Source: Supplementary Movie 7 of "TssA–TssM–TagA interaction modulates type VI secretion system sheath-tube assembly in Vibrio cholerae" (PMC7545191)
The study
The authors use fluorescence microscopy of Vibrio cholerae to study how the type VI secretion system (T6SS), a contractile needle-like machine, starts and stops building its sheath-tube. They delete or overexpress individual components, including TssA (previously proposed to prime assembly), TssM (an inner-membrane complex protein) and TagA.

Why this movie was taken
It compares two strains side by side. Left, labelled ΔtssA: cells lacking tssA. Right, labelled ΔtssA/pTssM: the same deletion carrying a plasmid that expresses TssM from an arabinose-inducible promoter. The sheath protein VipA is fused to sfGFP, shown in grayscale; unassembled protein gives a diffuse signal, while assembled or aggregated protein is locally brighter. The frame count fits the contractile (normal VipA) sheath version, imaged by widefield microscopy on agarose pads at 10 s per frame for 5 min. No clock is printed. The scale bar is unlabelled in the frames, probably 5 µm as in the paper's figures.

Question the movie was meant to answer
Does expressing TssM change the distribution and dynamics of the sheath protein in cells lacking TssA?

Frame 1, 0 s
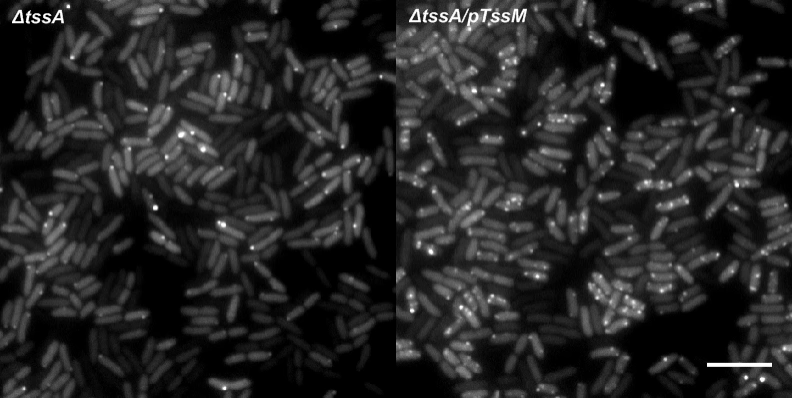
The type VI secretion system is a spring-loaded injector. A TssJLM complex, with TssM spanning the inner membrane, anchors a baseplate, from which an Hcp tube grows across the cytoplasm inside a sheath of VipA and VipB. From other work, TssA helps initiation and stays at the growing distal end, while TagA helps stop growth at the opposite side of the cell. Contraction fires the tube outward, and ClpV then recycles the sheath subunits. V. cholerae without TssA is crippled but not dead: it still makes short dynamic sheaths and a rare full-length one, growing slowly (PMC6745524). This experiment asks whether extra TssM, probably by supplying more membrane anchors, can raise sheath initiation when TssA is missing.

At the start, most ΔtssA cells hold VipA-sfGFP as a dispersed cytoplasmic pool; a minority carry a bright focus, often at a pole. Many TssM-expressing cells instead concentrate VipA into several foci at poles and along the cell edges, about three times as many foci over a similar area of cells, as expected if sheath protein gathers at envelope sites. Neighbouring cells remain diffuse, perhaps because plasmid induction or VipA levels vary.

Most of this VipA is in compact spots, though at least one TssM-expressing cell already has a short band lying across its width. One frame cannot tell whether the spots are starting sheaths, contracted sheaths or inert aggregates. Their turnover over time should help separate these possibilities.

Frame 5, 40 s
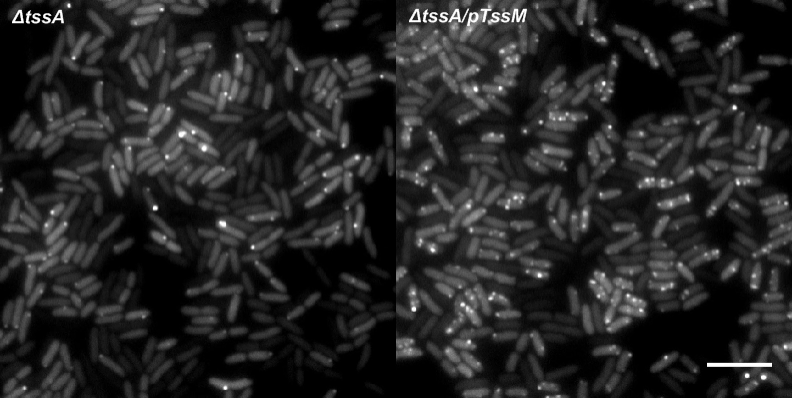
TssM-expressing cells are starting and dismantling VipA assemblies at envelope sites, while the ΔtssA cells keep VipA mostly as a dispersed pool and nearly all their bright foci stay in place. In one TssM-expressing cell that was almost diffuse, a focus appears at the side wall by 10 s, brightens and begins to reach inward by 40 s, as expected of a sheath growing from an anchor in the envelope.

Other assemblies go the other way. A bright focus at one cell's corner fades almost completely by 40 s. In another cell, a short band lying across the width at 0–20 s draws in to a compact spot by about 40 s, which fits a sheath that has contracted, though one short band could also have tilted. Gains and losses in different cells at the same time argue against a simple focus shift.

The steady ΔtssA foci contrast with wild-type V. cholerae, where sheaths repeatedly assemble, contract and are disassembled by ClpV. They are more likely inert aggregates or stalled assemblies than cycling sheaths. Most TssM-cell foci also persist this far, so 40 s is too short to say which of them are stalled.

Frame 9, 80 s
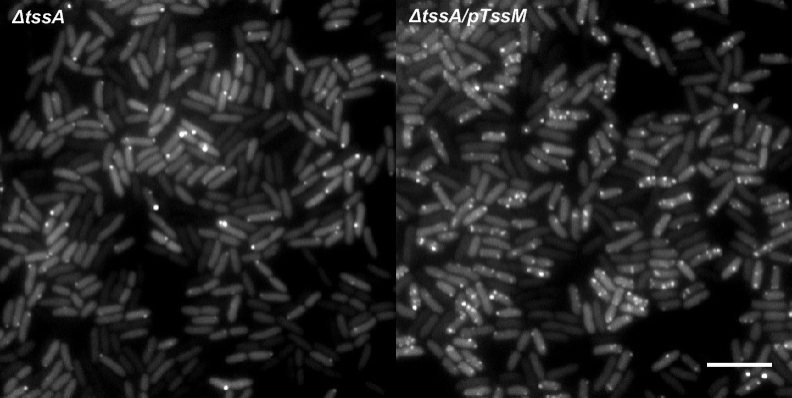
A sheath is now visibly elongating in a TssM-expressing cell without TssA: the focus that started at a side wall has stretched into a thin band that reaches most of the way across the cell's width by 80 s. Its length rises from about 0.3 µm, the blur limit, at 10 s to 0.55 µm, a few nanometres per second. In other work, wild-type sheaths grow at about 23 nm per second and ΔtssA sheaths at about 3 nm per second (PMC6745524). Extra TssM therefore lets this sheath start, but probably does not replace TssA's help in adding subunits at the distal end.

Elsewhere in the same population, a wall focus that appeared by 50 s brightens strongly by 80 s, and a focus that was bright until about 50 s fades over the next 30 s, releasing VipA back to the pool or moving it to other sites. Because adjacent cells gain and lose signal over the same period, defocus is a weak explanation.

The ΔtssA cells hold essentially the same diffuse pool and the same bright foci. Most TssM-cell foci also keep their places over these 40 s, but with sheaths growing this slowly, a steady focus could still be a very short sheath rather than a stalled one.

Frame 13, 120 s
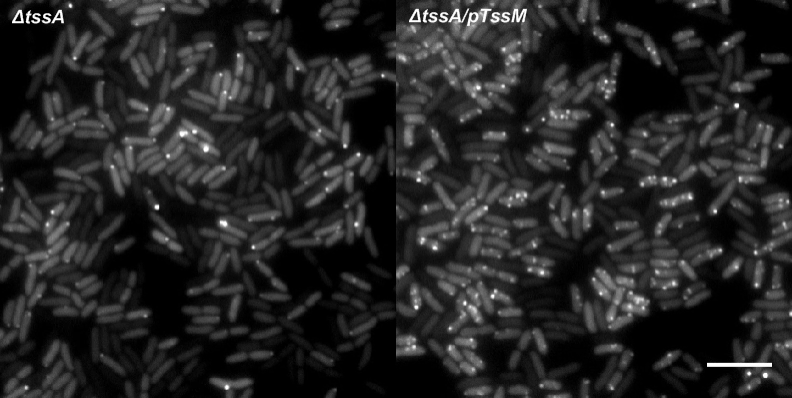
TssM-expressing cells now carry sheaths at different stages of assembly. The band seen growing earlier reaches about 0.6 µm by 90 s and stays extended across the cell to 120 s. In another cell, the bright wall focus elongates from about 0.4 to 0.5 µm, and in a third, VipA gathers at a new focus beside the pole from about 100 s. Growth from the side wall across the cell fits addition of subunits at the end far from the membrane anchor, as shown in spheroplasts (PMC5511345).

The pause at full width is informative. In other work, most wild-type sheaths contract within seconds of reaching full length, while others lose TssA from the tip and stay extended, often with TagA at the distal end (PMC6745524). TagA could probably hold this sheath too, but it is not labelled here.

Nearly all ΔtssA foci are unchanged after two minutes. One exception is a focus set back from a pole, which brightens to 90 s, jumps to the pole tip at 100 s and then weakens. That could be a short sheath contracting, which ΔtssA cells are known to make, or a drifting aggregate. So TssM makes assembly much commoner, on top of rare activity that needs no extra TssM.

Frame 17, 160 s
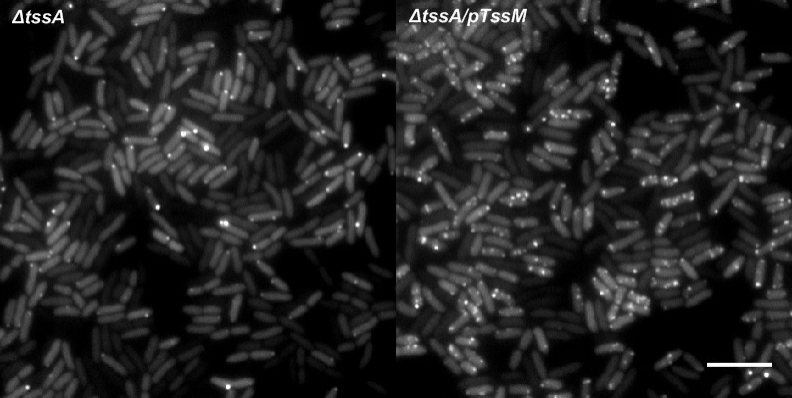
Sheaths contract in TssM-expressing cells that lack TssA. The band that had spanned one cell shortens in a single 10 s step at 130 s and by 160 s is a compact, bright spot at the side wall where it began. Its peak brightness rises by more than half while its total fluorescence changes little, so VipA has been packed into a shorter structure rather than lost or blurred. A second sheath, which had grown to nearly 0.6 µm by 130 s, shortens to about 0.4 µm at 140 s and also brightens, gathering at its starting side.

This is what a spring-loaded sheath anchored at one wall should do. In other work, contraction to about half length takes less than 2 ms (PMC5511345), far below the sampling here, so the further compaction over 130–160 s is probably tilting or the start of ClpV disassembly. Contraction suggests firing, but VipA alone does not show an Hcp tube leaving the cell.

Meanwhile other bands lengthen across cell ends and reach about 0.6 µm by 160 s. Rows of foci in some cells mostly hold their positions, as do nearly all ΔtssA foci.

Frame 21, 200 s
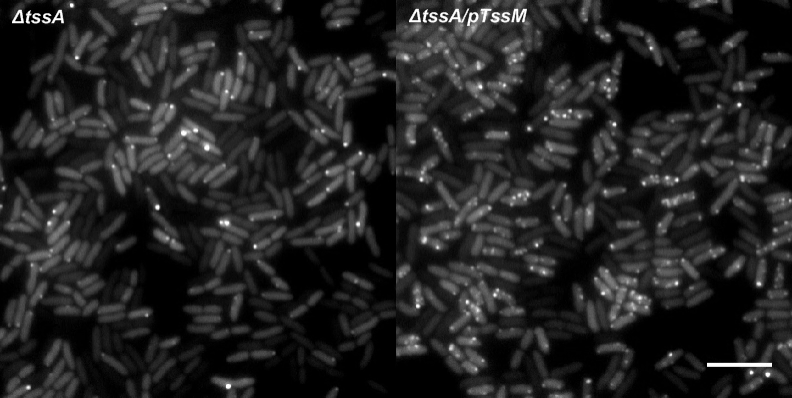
TssM-expressing cells now show the last step of the sheath cycle as well as new contractions. The two compact spots left by earlier contractions lose VipA signal over 170–200 s, as expected when ClpV takes a contracted sheath apart; ClpV itself is not imaged, so that cause is inferred. At the same time another sheath, grown from one corner of a cell end to about 0.5 µm by 190 s, shortens at 200 s while its peak brightens. A band across a fourth cell's end holds to 180 s and is shorter by 190 s.

New assembly continues alongside. In one cell a focus widens from about 190 s into a short band across the width, which remains at 200 s. Cells out of step with each other mean that sheaths are starting all the time, rather than all responding to one event or one focus change.

The ΔtssA cells keep their diffuse pool and almost all their foci, but in one cell a new bright focus forms at the pole by 200 s. VipA can therefore still gather without TssA or extra TssM, only rarely. Many foci in TssM-expressing cells hold still, and may be stalled assemblies, slow short sheaths or aggregates.

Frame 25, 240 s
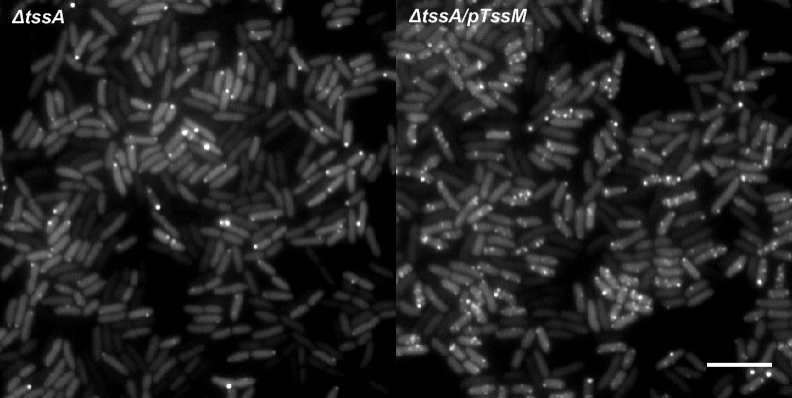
With extra TssM, sheaths keep passing through contraction and disassembly. The first sheath that contracted has almost vanished by 240 s, about 80 s after it became compact. The one that shortened at 200 s sits as a compact spot back on its starting side, and another becomes compact at 220 s and dims. The short band that was widening at 200 s also does not last: it stays across the cell's width to about 220 s, then becomes compact at one edge by 240 s.

The most telling event is in a ΔtssA cell with no extra TssM. A faint spot develops from about 210 s and extends by 240 s into a band about 0.7 µm long lying across the cell. This fits earlier work, in which TssA is not strictly required and occasional full-length sheaths still form (PMC6745524). TssA loss therefore makes sheath assembly rare rather than impossible, and TssM probably acts on how often it starts.

Nearly all other ΔtssA foci stay put. In TssM-expressing cells most foci also remain from 200 to 240 s, but about one in ten is lost and a similar number appear, so the pattern as a whole is steady while its members change.

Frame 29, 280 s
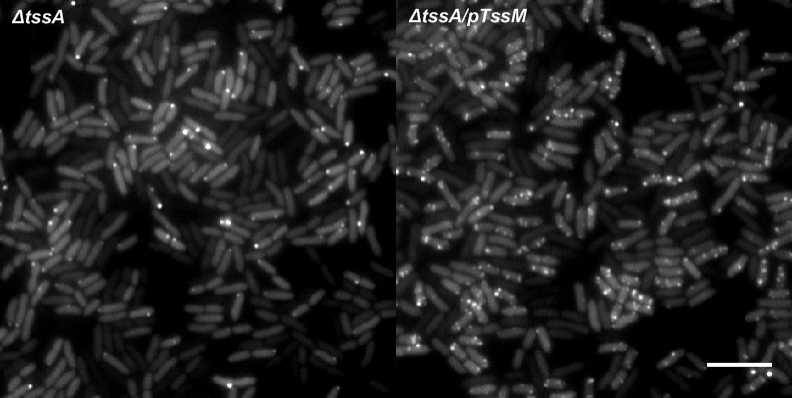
A ΔtssA cell completes a contraction-like step: the VipA band that spanned it at 250–260 s, about 0.7 µm long, shrinks to under 0.5 µm by 280 s and becomes a compact spot. One such event among so many static foci shows that the sheath machinery still works without TssA, but is seldom started.

In the TssM-expressing cells, disassembly goes on. Two compact spots left by earlier contractions dim, and one is gone by 280 s, returning the cell end to a diffuse pool. In the cell whose short band had become compact at one edge, that assembly moves to the pole and merges with the focus there by 280 s. A contracted sheath that has let go of its anchor could drift like this, though the movie does not report attachment.

Rows of spots along cell edges and cells packed with foci remain recognisable. Because sheaths here take more than a minute to cross a cell and about a minute more to clear after contraction, a focus that looks steady for 40 s need not be dead. Foci that have lasted since the start are better candidates for stalled assemblies or aggregates.

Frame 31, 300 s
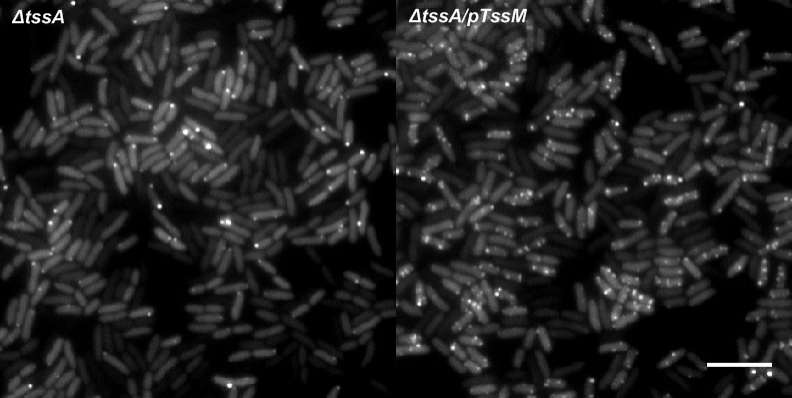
Both strains change little in the last 20 s, apart from continued fading in a few TssM-expressing cells: a compact focus that had brightened until about 240 s is now nearly gone, and the remnant of one contracted sheath is dimmer still. ΔtssA cells finish with VipA mostly in the cytoplasmic pool, nearly the same bright foci as at the start, and the compact spot left where one band shortened.

Over five minutes the two populations separate in number and in turnover. About 85% of bright ΔtssA foci can be followed from start to end, against roughly half in TssM-expressing cells, where about five to six times as many new foci appear. Some of these foci lengthen across the cell, shorten and fade, so TssM restores cycles of sheath assembly and contraction to cells without TssA. This fits TssM supplying extra anchors at which a baseplate can start a sheath, partly bypassing TssA at initiation.

Its help seems limited to that step, since growth stays slow. Hcp secretion or prey killing would test whether these contractions deliver effectors.

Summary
The T6SS fires when a VipA/VipB sheath, built around an Hcp tube on a baseplate and a TssJLM membrane anchor, contracts; ClpV then recycles the subunits. In other work, TssA helps sheaths start and grow. Without TssA, most cells here keep VipA-sfGFP as a cytoplasmic pool from 0 to 300 s. A minority carry bright foci, often polar. About 85% of the bright ones last all five minutes, so most are probably aggregates or stalled assemblies. Rare activity remains: in one ΔtssA cell a VipA band extends across the width by 240 s and shortens to a compact spot by 280 s.

With TssM expressed, cells carry about three times as many foci from the start, and about five to six times as many new ones appear. Some go through a recognisable sheath cycle. In the clearest, a focus appears at a side wall at 10 s, extends across the cell by about 90 s, stays extended to 120 s, shortens from 130 s to a bright spot on its starting side by 160 s, and fades by about 240 s. Others contract at about 140, 190 and 200 s. Cells are out of step, so sheaths start throughout the movie.

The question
Yes for both distribution and dynamics, within this one comparison. TssM expression goes with many more VipA foci at 0, 80, 160, 240 and 300 s. It also goes with more turnover: roughly half of the foci present at the start are lost by 300 s, against about 15% of bright foci in ΔtssA cells. Growth followed by shortening at nearly constant total fluorescence is hard to explain by focus shifts. Turnover is still lower than in parental cells in another movie of this study, where sheaths cross the cell faster, so the rescue looks partial. TssM therefore probably raises initiation without TssA. The movie lacks an empty-plasmid control, and VipA alone does not show Hcp secretion.

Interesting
First, sheaths in TssM-expressing cells grow slowly, roughly 2–4 nm per second at the probable scale and after no correction for blur. That is close to the 3 nm per second reported for ΔtssA and far below the wild-type 23 nm per second (PMC6745524). I am moderately confident that TssM restores starting but not fast growth. Imaging at 2 s per frame with TssA restored would test it.

Second, TssM-expressing cells differ sharply: cells packed with foci lie beside diffuse ones. I am confident of the pattern. The cause is probably uneven arabinose induction or plasmid copy number, or a threshold for initiation. Tagging TssM and comparing its level with focus number in each cell would test this.

Third, in several cells the shortened sheath gathers on the side where growth began, which suggests a fixed envelope anchor there. In one cell, though, the compact assembly then moves to the pole, so contracted sheaths may sometimes let go. That is a guess with low confidence. Co-imaging a baseplate protein and ClpV would show whether the anchor stays behind and how the sheath is cleared.

